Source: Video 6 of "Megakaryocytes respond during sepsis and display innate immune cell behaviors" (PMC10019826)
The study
The authors examine megakaryocytes, the precursors of platelets, in samples from sepsis patients, and test in vitro how megakaryocyte-lineage cells behave when exposed to chemoattractants, bacteria and bacterial products.

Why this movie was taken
It belongs to the microfluidic chemotaxis assays. Cells of the human megakaryoblastic line Meg-01 are loaded outside a circular well primed with SDF1-α, the positive-control chemoattractant, which diffuses out to form a gradient. Grey is transmitted light; blue is Hoechst, a DNA stain marking nuclei. One panel shows a circular well with a narrow side channel entering from the left; the cells lie outside the surrounding wall. Images were taken every 10 min; the printed clock runs from 00:00 to 17:10, read as hours:minutes. No scale bar; the methods give wells 200 µm across, but for a comb-channel device, and no comb is visible here. It is unsure whether the file matches the Video 6 or the Video 2 caption; both describe Meg-01 cells, SDF1-α and Hoechst.

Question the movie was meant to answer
What do Meg-01 cells do over time near a side channel and well containing SDF1-α, and does their shape or Hoechst signal change?

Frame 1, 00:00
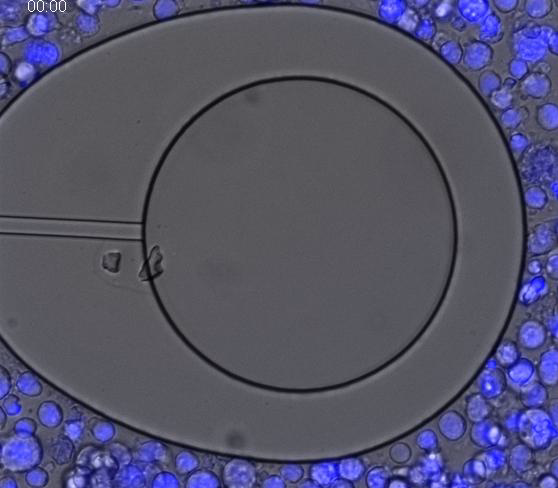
Meg-01 cells are megakaryoblasts, platelet precursors that vary widely in size and DNA content. In other work, Meg-01 cells and primary megakaryocytes respond to SDF1-α through CXCR4, a Gi-coupled receptor that regulates chemotaxis (PMC11276893). In marrow this axis is thought to draw megakaryocytes toward sinusoids, although live imaging in mice found slow, undirected movement and challenges that model (PMC5527048). Here the primed well is the source. If its wall is solid, SDF1-α should escape mainly along the narrow side channel, so cells pressed against the outer wall may be close to the source yet receive little directional cue. The assay asks whether cells find the channel, squeeze their large nuclei through it and reach the well, or change shape where they are.

At the start the cells are unpolarised: nearly all are round, singly or in clumps, with no clear leading edge, and neither the visible channel nor the well holds any cell. Their diameters differ severalfold, and some of the largest look granular or lobed, which could mean polyploid cells, tight clusters or dying cells. Hoechst fills much of most cell profiles, as expected for large nuclei, though out-of-focus light may add to this. A few small, intense spots may be condensed chromatin, while an occasional cell is barely stained, so viability and dye uptake are probably already uneven.

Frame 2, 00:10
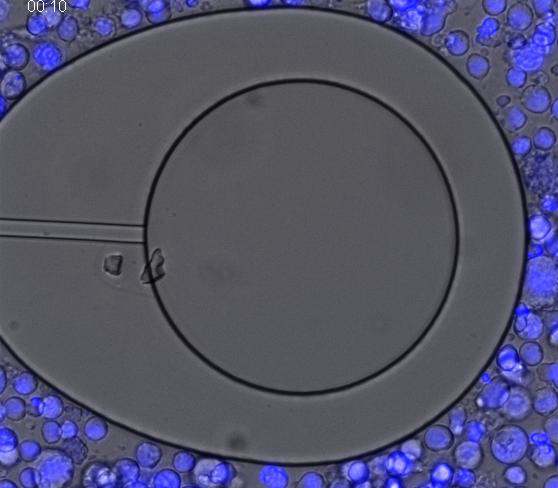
The Meg-01 cells reshuffle along the outer wall without polarising, so most of this movement is probably passive. Loosely attached suspension cells can still be settling, rolling or carried by slow flow after loading. Many neighbours have changed so much that single cells cannot be matched with confidence across the 10-minute gap; a large, strongly Hoechst-stained cell or clump now sits against the wall at the well's far side. The granular body just above it and the clump farther out stay nearly in place, so these are probably stuck down while others remain mobile.

The cells that moved are still round, with no convincing leading edge or tail, which argues against CXCR4-driven crawling, though blebbing or brief protrusions could be missed between frames. SDF1-α is small enough to diffuse out within minutes to hours, so the gradient may still be forming. The visible channel and the well remain empty. Hoechst still varies from cell to cell, and differences at any one spot mostly reflect cell exchange and focus rather than nuclear change.

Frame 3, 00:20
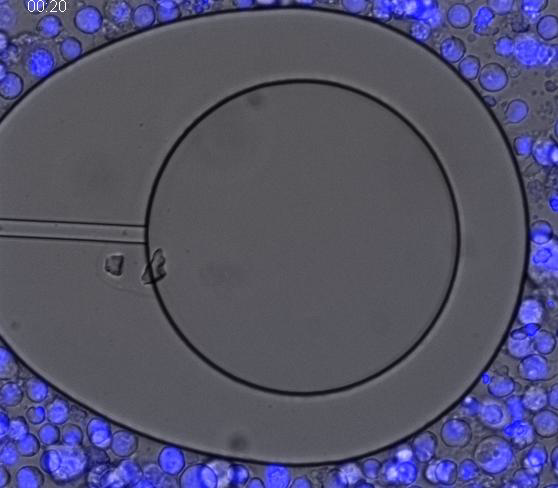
The Meg-01 cells keep shifting along the outer wall without a shared direction, which still fits passive jostling and loose adhesion better than chemotaxis. The large clump at the far-side wall appears to have slid about half its width along the wall, and a small, intensely Hoechst-stained body now overlaps it. Below, a large granular cell seems to have moved a shorter distance along the wall. The differing paths argue against one uniform flow, though local eddies or collisions remain possible.

A tiny Hoechst-bright body lower on the wall has not moved, so it is probably stuck; it could be a nuclear fragment or a dying cell. The granular body I took to be fixed is no longer recognisable as a compact mass, so it was less firmly attached than I suggested.

Most cells stay round. A few faint bulges beside one near-wall cell could be blebs or debris. No cell has entered the visible channel or well, and no consistent nuclear change is evident.

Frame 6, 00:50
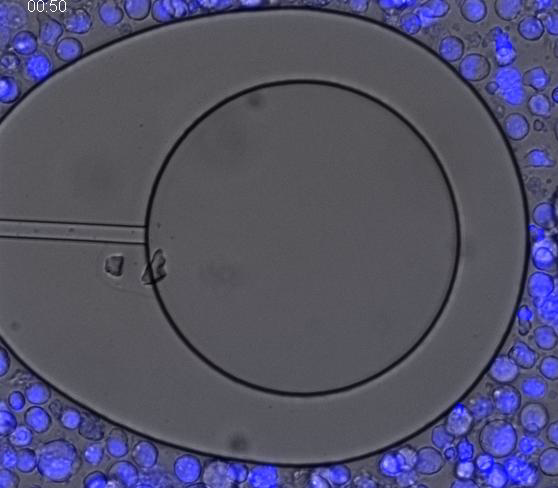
A few Meg-01 cells now briefly lose their round shape, the first fair sign of active cortical remodelling here, but none sustains it as migration. Near the far-side wall, a cell was drawn to points at 00:30 and a pear-shaped cell lay nearby at 00:40, perhaps the same one; by 00:50 its neighbourhood holds mostly round cells. Actin-driven protrusion or blebbing could explain this, as could a tether stretched by jostling, so CXCR4 signalling cannot be inferred. Another cell, farther up the wall, is now angular.

Two very large cells below the well drift little while smaller neighbours change places, probably through greater weight or firmer adhesion. The strongly stained clump above has shifted and reshaped, so its cells are loosely joined. A small two-lobed body, Hoechst-bright in one lobe only, has rested on the wall since 00:30 and may be a dying cell.

The tiny bright body I called stuck has probably slid along the wall. The channel and well remain empty of cells.

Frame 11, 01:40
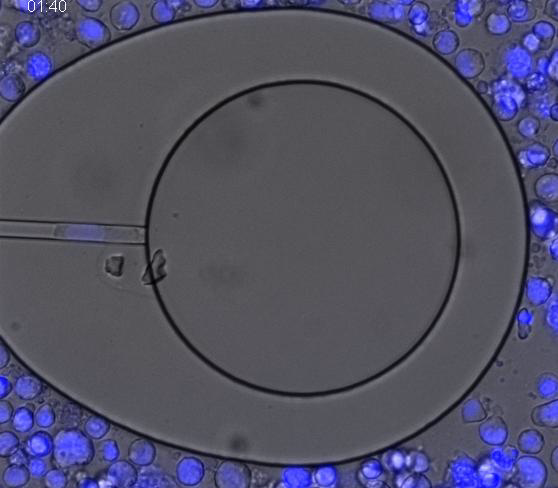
A Meg-01 cell has now entered the side channel and is advancing toward the well, the first movement here that looks like directed migration. A Hoechst-free cell front, a bulb on a narrow neck, appears in the channel at 01:20. The nucleus follows by 01:30, and its leading edge then advances by roughly a third of the well's diameter by 01:40. The cell fills the channel's width, with its nucleus elongated near the rear and pale cytoplasm reaching almost to the well mouth. This layout suggests a front extended by actin or by pressure, with rear contraction pushing the nucleus forward, probably guided by SDF1-α through CXCR4. Confinement could contribute. A small particle in the channel barely moved from 00:40 to 01:20, even as the front came up behind it, so steady flow through the channel is unlikely to have carried the cell in, unless that particle was stuck. Still, this is one cell.

Outside, cells thin out along the lower far-side wall, and a few become pear-shaped or angular without sustained polarity. The two-lobed body stays fixed as neighbours leave, so it is firmly attached. One of the two very large cells I called little-moving has gone from its place, so size alone does not anchor them.

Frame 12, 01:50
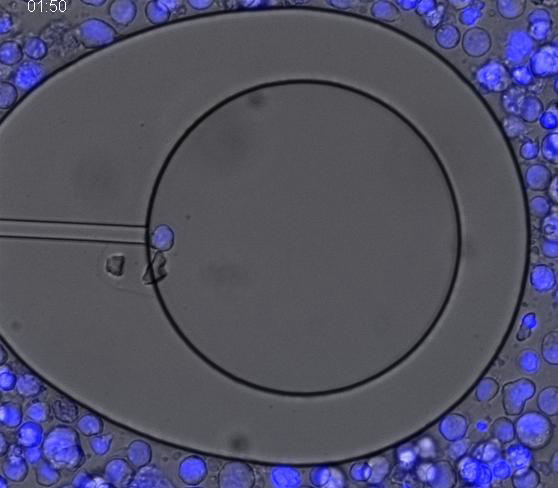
The migrating Meg-01 cell has passed through the side channel and now sits rounded just inside the well mouth, so this cell can fit its nucleus through the constriction. Its nucleus advanced about a quarter of the well's diameter in 10 minutes, somewhat less than in the interval before. The stretched cell and nucleus have become compact and nearly round, probably because cortical tension and nuclear elasticity restore their shape once the walls stop squeezing. Hoechst still marks one intact-looking nucleus, and no fragment is visible in the channel. Rounding at the mouth may also reflect lost wall traction and a flatter SDF1-α gradient in the well; a brief pulse of flow at entry remains possible.

Outside, cells still rearrange without converging. Near the lower far-side wall, a cell is bent and angular, with Hoechst across both lobes, which could be active deformation or two touching cells. The two-lobed body has tilted, so it is probably tethered rather than firmly attached as I said.

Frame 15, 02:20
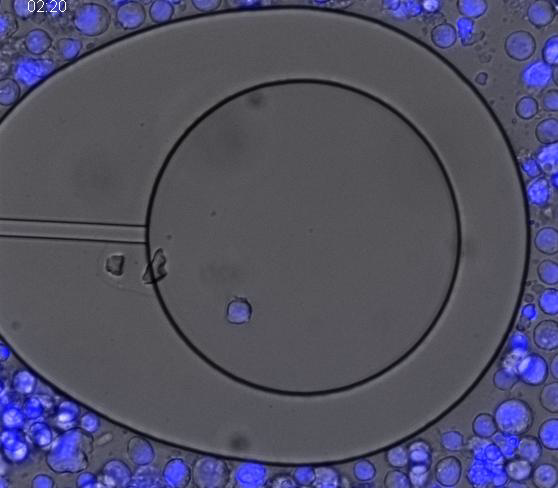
The Meg-01 cell in the well keeps remodelling its cortex and wanders without holding a course, as expected if SDF1-α is nearly uniform there. By 02:00 it has moved about a fifth of the well's diameter along the inner wall and is drawn out with pointed ends. By 02:10 it has left the wall for the well floor, with a pale, Hoechst-free protrusion behind it relative to its path. By 02:20 it is compact and cornered, has moved little and has turned slightly back. Its rounding at the mouth was therefore transient, not a lasting loss of polarity. The protrusions suggest active actin or blebbing, but small particles in the well also drift, so some of its movement may be passive. Hoechst still marks one compact nucleus.

No second cell follows through the visible channel. Outside, the bent cell becomes oval and then blocky, favouring one deforming cell over two touching cells. The two-lobed body swings outward and back, supporting a tether.

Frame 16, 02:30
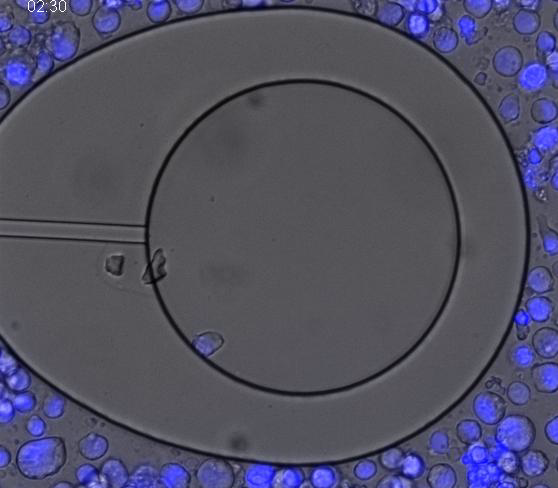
The Meg-01 cell in the well is still motile and asymmetric, but it has no lasting heading. It has crossed about a seventh of the well's diameter back to the inner wall, with its nucleus against the wall and a blunt, Hoechst-free lobe pointing into the well. The nucleus therefore sits on the leading side and pale cytoplasm trails, the reverse of its layout in the channel. The lobe could be a contractile rear, a bleb, or a new front forming away from the wall. Suspended particles shift less and in other directions, which makes uniform flow less likely and favours active crawling in a weak or uneven SDF1-α gradient. Hoechst still marks one compact nucleus.

No second cell is in the visible channel. Outside, the crowd near the lower wall loosens, and a very large cell there looks elongated and angular, so deformation is not limited to small cells. On the far side, one cell bears a tapering process, which could be a tether or protrusion.

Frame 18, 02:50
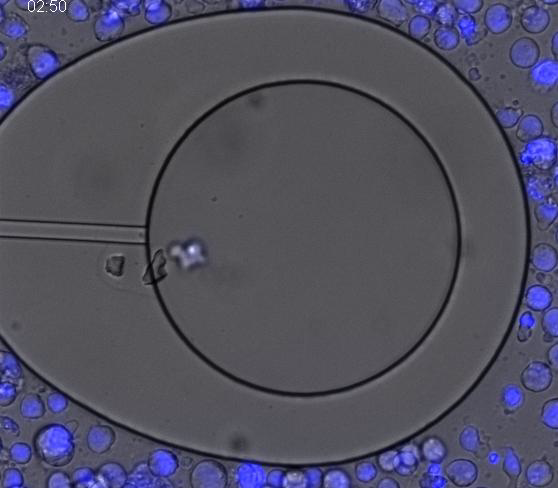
The Meg-01 cell in the well stays motile and turns back toward the entry mouth, while probably also moving out of the focal plane. At 02:40 it is elongated against the inner wall, about a sixth of the well's diameter nearer the mouth. By 02:50 it has gone slightly farther again, left the wall and become multilobed. Its blurred, bright outline suggests it climbed the wall toward the roof or lifted off. The lobes could be actin protrusions or blebs. Returning toward the entry argues against a strong inward SDF1-α cue now, although drift could carry a detached cell. The loss of focus means its pale, patchy Hoechst cannot be read as nuclear fragmentation.

No second cell is in the visible channel. Outside, the strongly stained clump shifts and largely leaves view. The very large angular cell elongates, then appears nearly round, so its deformation was reversible if it is the same cell. The two-lobed body remains near the wall.

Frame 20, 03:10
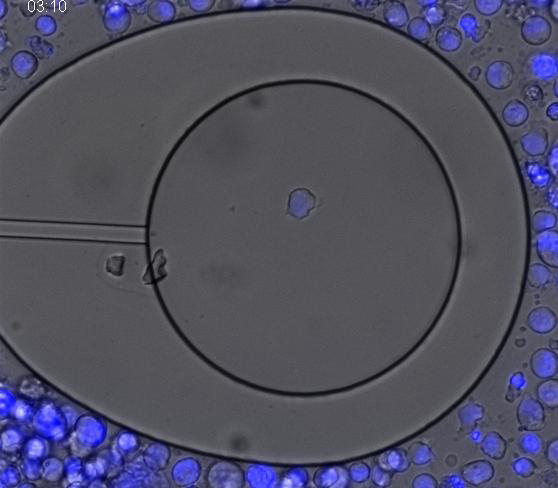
The Meg-01 cell in the well may have detached and drifted before regaining contact with a surface. By 03:00 it has crossed about two-fifths of the well's diameter, roughly one and a half times its longest earlier step inside the well, while still out of focus. Then it moves only slightly and returns to focus by 03:10. A small particle also shifts the same general way, by less than a tenth of the well's diameter, then pauses. Weak flow may therefore have moved both, with a cell lifted off the floor travelling farther; fast crawling under the roof cannot be excluded. Once back in focus, the cell is compact, with a cornered margin and tiny projections suggesting an active cortex, and its Hoechst is one even nuclear area. The patchiness was therefore focus.

Outside, cells pile into overlapping layers against the near-channel side of the lower wall, which fits flow or settling better than chemotaxis, as no second cell is in the visible channel. The two-lobed body has travelled about a fifth of the well's diameter along the far wall, so its presumed tether has released or never held firmly. A neighbour there has an angular, pointed outline.

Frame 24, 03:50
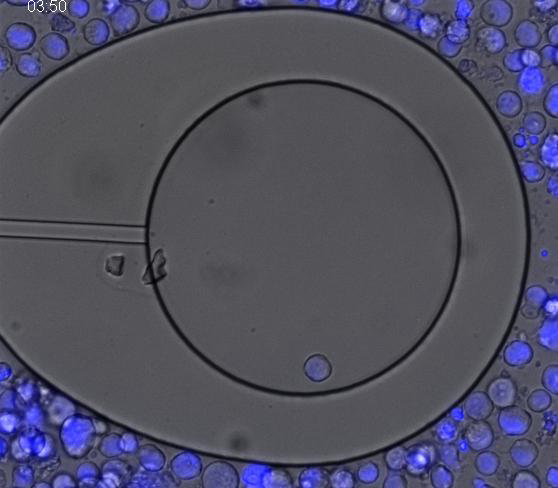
The Meg-01 cell in the well keeps relocating but gradually loses its polarity, ending as a smooth sphere near the lower inner wall. It moves about a third of the well's diameter by 03:20, when pointed, Hoechst-free projections face the entry side. It then turns away from them, so they were probably a contracting rear or unsuccessful protrusions. Over the next 20 minutes it moves more slowly and its projections shrink, and by 03:50 it advances only slightly. Small particles shift far less, which weakens my flow explanation, although a detached cell at another height could still drift. Rounding suggests weaker adhesion or reduced actin protrusion; mitotic rounding is possible, but Hoechst shows no condensed chromosomes.

Outside, several cells slide down the far wall and pack near its lower part, so local flow or crowding probably moves them together. The probable two-lobed body joins them, its pale lobe no longer distinct. A spiky cell there smooths and elongates before neighbours obscure it. No second cell enters the visible channel.

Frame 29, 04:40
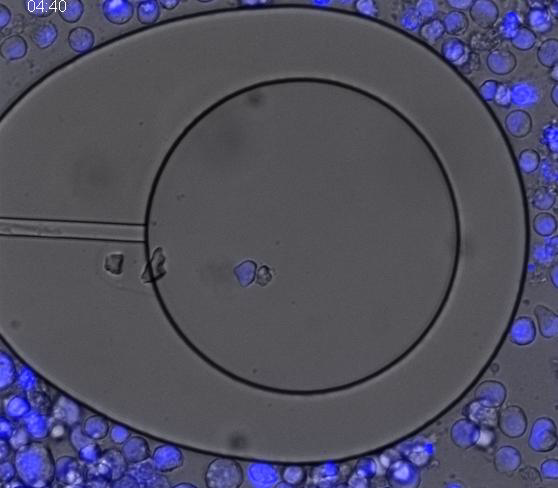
The Meg-01 cell in the well has regained polarity and separated its nucleus from a lobed mass of cytoplasm. Its rounding was brief, which argues against the mitosis I raised. Small blebs appear by 04:00, and pale projections surround the cell by 04:20. By 04:30 it has moved about a quarter of the well's diameter inward, trailing a lobed, Hoechst-free body that is still beside it at 04:40 while the nuclear part, now angular, heads toward the entry. Only one part stains, so this is not a normal division. The pale body is probably a contracting rear or cytoplasm being pinched off; platelet-like shedding, apoptotic blebbing or captured debris are possible, and a connecting bridge is unresolved.

By 04:40 granular, Hoechst-free material reaches along nearly half of the visible channel from its outer end, resembling the first cell's front, so a second cell may be entering. Outside, a far-side cell stays pear-shaped to triangular from 04:20 to 04:40 but barely moves, showing sustained asymmetry without migration.

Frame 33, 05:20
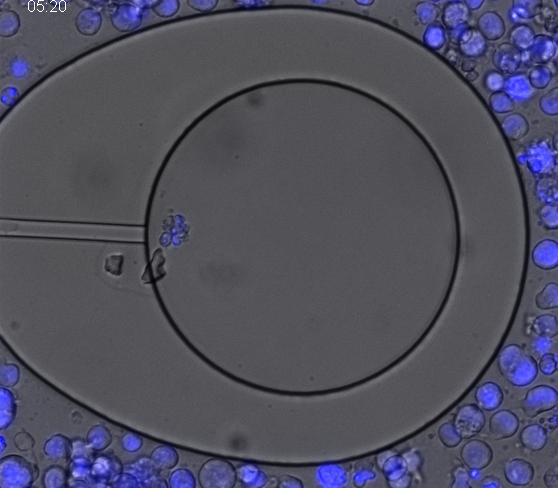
The Meg-01 cell in the well is probably dying by apoptosis, breaking into a cluster of small vesicles that carry DNA. It first moves toward the entry mouth, with its nuclear part rounding by 04:50 and the lobed, Hoechst-free mass still attached or close behind. Movement slows by 05:00, when a second, smaller Hoechst-positive lobe already sits beside the main one, and by 05:10 the smooth nuclear part has become several lobes. By 05:20 Hoechst is divided among many of them. Because the outlines are sharp, this is unlikely to be the focus artefact seen earlier. In other cells, caspases cleave and activate ROCK1, which drives actomyosin blebbing (PMC11139034), while nucleases and lamin cleavage break up the nucleus. DNA in the fragments argues against platelet-like shedding, so the pale body I favoured as a contracting rear was probably early apoptotic blebbing. Migration stress, Hoechst phototoxicity or isolation could contribute.

The granular material in the channel withdraws by 04:50, then returns over a short stretch of the outer end at 05:10 and 05:20, again without a nucleus. A cell outside is probably extending and retracting a front whose nucleus stays behind, though debris moved by flow is possible. Outside, a two-lobed, unevenly stained profile on the far wall is probably two cells in contact.

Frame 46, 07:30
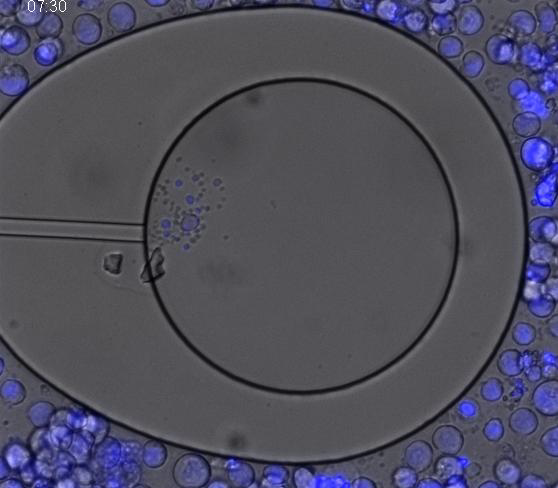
The Meg-01 cell in the well has come apart, and its vesicles separate instead of remaining one shrunken corpse. The cluster stays compact until 06:00 while dividing into more, smaller lobes. It then loosens by 06:20, and by 07:30 dozens of separate round bodies spread over about a third of the well's diameter. Their smooth outlines suggest resealed membranes, and summed Hoechst in the well stays similar to that of the intact cell, so little DNA has leaked and simple lysis is unlikely. They spread in several directions, mostly along the inner wall, as expected if connecting bridges break and the pieces diffuse or drift weakly.

Most small vesicles now lack clear Hoechst, while a larger central body and a few others keep it. My dismissal of platelet-like shedding was therefore too strong: Meg-01 can release such particles, though the divided DNA still favours apoptotic bodies, and both could occur.

A Hoechst-free granular front reaches into the outer channel again at 06:00–06:10 and has withdrawn by 06:20, so repeated probing without nuclear entry looks likely. Outside, the two touching cells come to share one rounded outline by 06:10–06:30, through overlap, engulfment or fusion. Hoechst-bright vesicle clusters also lie along the lower far wall, so crossing the channel is probably not required for fragmentation.

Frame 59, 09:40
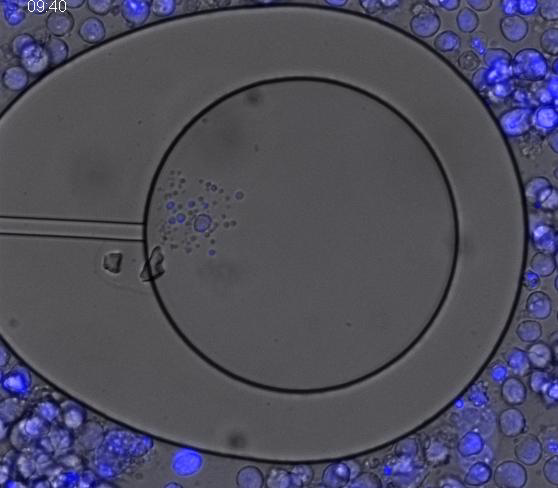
The vesicles from the Meg-01 cell persist but have almost stopped dispersing. Over two hours their cloud shifts only slightly away from the inner wall, and one outlying vesicle wanders outward and partly returns, so they are neither crawling nor following SDF1-α. Free particles this small should probably have spread farther, so the floor or residual bridges may hold them. Their round outlines suggest that many membranes remain sealed. The largest body and a few small ones keep Hoechst, favouring stable apoptotic bodies, though the unstained ones could still be platelet-like.

Pale granular fronts enter the outer end of the channel briefly at 07:50–08:00 and 09:20, and no nucleus follows either. Outside, loose cells clear from the lower far side by 08:10 and crowd back by 09:40, which fits passive transport. The near-channel clump stays, so it is firmly attached. A Hoechst-bright body slides along the lower wall and halts beside it. It is as large as intact cells and evenly stained, so it is more likely a dead cell with a leaky membrane or a bare nucleus than condensed chromatin. A diffuse Hoechst patch near the lower far wall may be released DNA or an out-of-focus cell.

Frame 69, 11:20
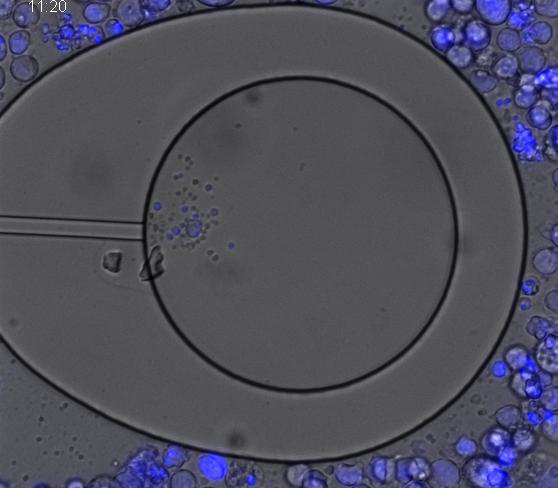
Meg-01 cells outside the well now show widespread signs of death, while the vesicles inside persist without reforming a cell. Near the upper wall on the channel side, a compact Hoechst-bright cluster comes into view by 10:30 and loosens into many small stained bodies by 11:20; another lies by the far wall. DNA divided among rounded bodies, as in the well, favours apoptosis over platelet-like shedding, probably from long culture, crowding or dye and light stress.

The near-channel clump slides along the wall as one mass at 11:00–11:10 and has gone by 11:20, leaving small unstained particles, so its cells were attached to each other more than to the device. The granular mass and Hoechst-bright body beside it shift the same way, fitting bulk flow or collective detachment better than chemotaxis.

In the well, one group of unstained vesicles strays and partly returns while a stained one drifts out and back, which argues against bridges holding those pieces. The largest body keeps its Hoechst. A small pale front shows at the outer end of the channel at 10:50 only, again without a nucleus.

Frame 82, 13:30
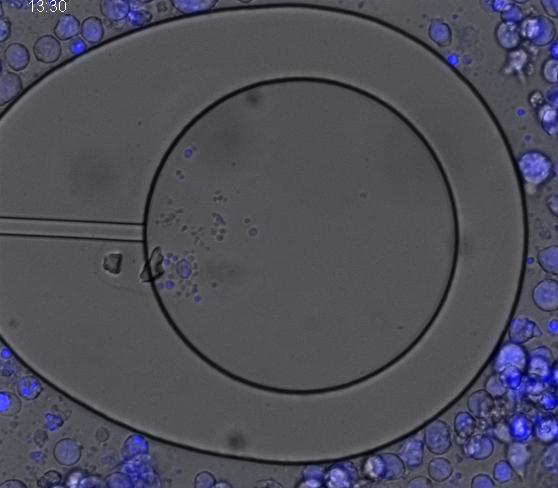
The remains of the migrated Meg-01 cell are separating into pieces that still travel together and pieces that are truly free. From about 12:00 the largest Hoechst-positive body moves slowly along the inner wall, away from the entry mouth, by about an eighth of the well's diameter. Its ring of small vesicles comes with it, so membrane strands or sticky DNA probably hold them. Most unstained vesicles lag near the mouth or drift inward, and one stained vesicle wanders out and back. Dispersal has therefore resumed without crawling.

Hoechst-free granular fronts enter the channel at 11:30, at 12:20–12:30, when one reaches nearly half of its visible length, and at 13:10. Each is gone by the next image without a nucleus, as expected if cells outside keep probing.

Outside, cells repopulate the nearly bare lower wall on the channel side from 11:40. The fragmented cluster by the upper wall keeps its place until 13:10, then is replaced by rounded cells at 13:30, fitting intermittent passive transport. Many cells still look intact, and a few on the far side are tapered or angular, so my "widespread" death was too strong. At 11:40–12:10 a very large cell there shows many round, Hoechst-poor spaces, probably vacuoles. One spiky, mostly unstained body could be a blebbing cell or debris.

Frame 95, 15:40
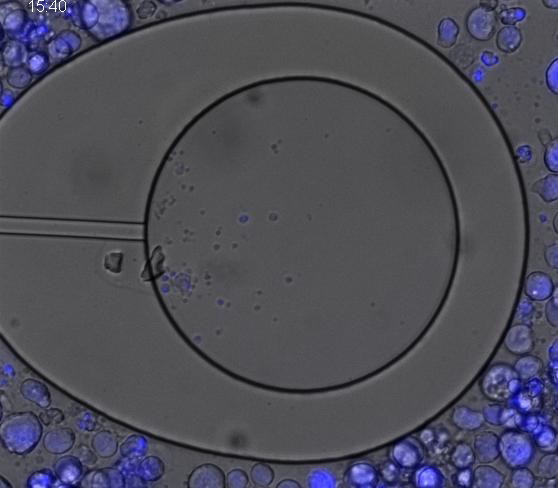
The vesicles left by the migrated Meg-01 cell are being lost from their group one by one, so whatever holds them is weak. The largest Hoechst-positive body barely advances along the inner wall, but its ring thins, and a few stained vesicles lie farther along or inward by 15:40. A stained vesicle higher in the well first keeps to the wall, then drifts inward after 14:40. Unstained pieces now reach nearly half the well's width. The divergent, unsteady paths fit diffusion with weak flow, not chemotaxis. Hoechst persisting in the stained pieces favours sealed apoptotic bodies, though the unstained ones could still be platelet-like.

Outside, a very large cell near the lower far wall already shows round, Hoechst-poor spaces by 14:40. These are probably vacuoles in a stressed cell, although gaps between polyploid nuclear lobes or engulfed bodies are possible. Above it, a bulging cell stays in place from 14:10 to 15:20; a smaller granular body occupies its place by 15:40, through fragmentation or exchange. Cells crowd the upper channel-side wall, and a short pale front probes the outer end of the channel at 14:50–15:10, yet no second nucleus enters the visible part.

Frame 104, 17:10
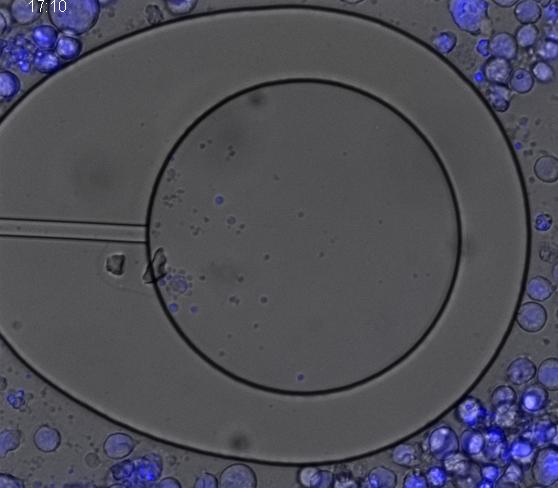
The migrated Meg-01 cell's remains still persist without crawling. From 15:40 to 17:10 the largest Hoechst-positive body stays near the inner wall with a close ring of small vesicles, so their attachment is firmer than I said; membrane strands or sticky DNA may hold them. Free pieces diverge: one stained vesicle travels roughly a third of the well's diameter along the lower wall, mostly away from the entry, while others higher up wander and partly return. This fits diffusion with weak local flow. Retained Hoechst still favours apoptotic bodies.

Outside, the very large vacuolated cell sinks into a growing pile along the lower far wall and is lost among neighbours, so its fate is unknown. Divided Hoechst in a cluster at the upper channel-side wall suggests further apoptosis, though many cells remain round and intact. Beside that cluster a cell about twice its neighbours' diameter, with Hoechst across it, keeps a smooth round outline, so it is probably a living polyploid cell.

No cell front or second nucleus is in the visible channel during this interval. One entry, without an SDF1-α-free comparison here, is compatible with chemotaxis but cannot establish it.

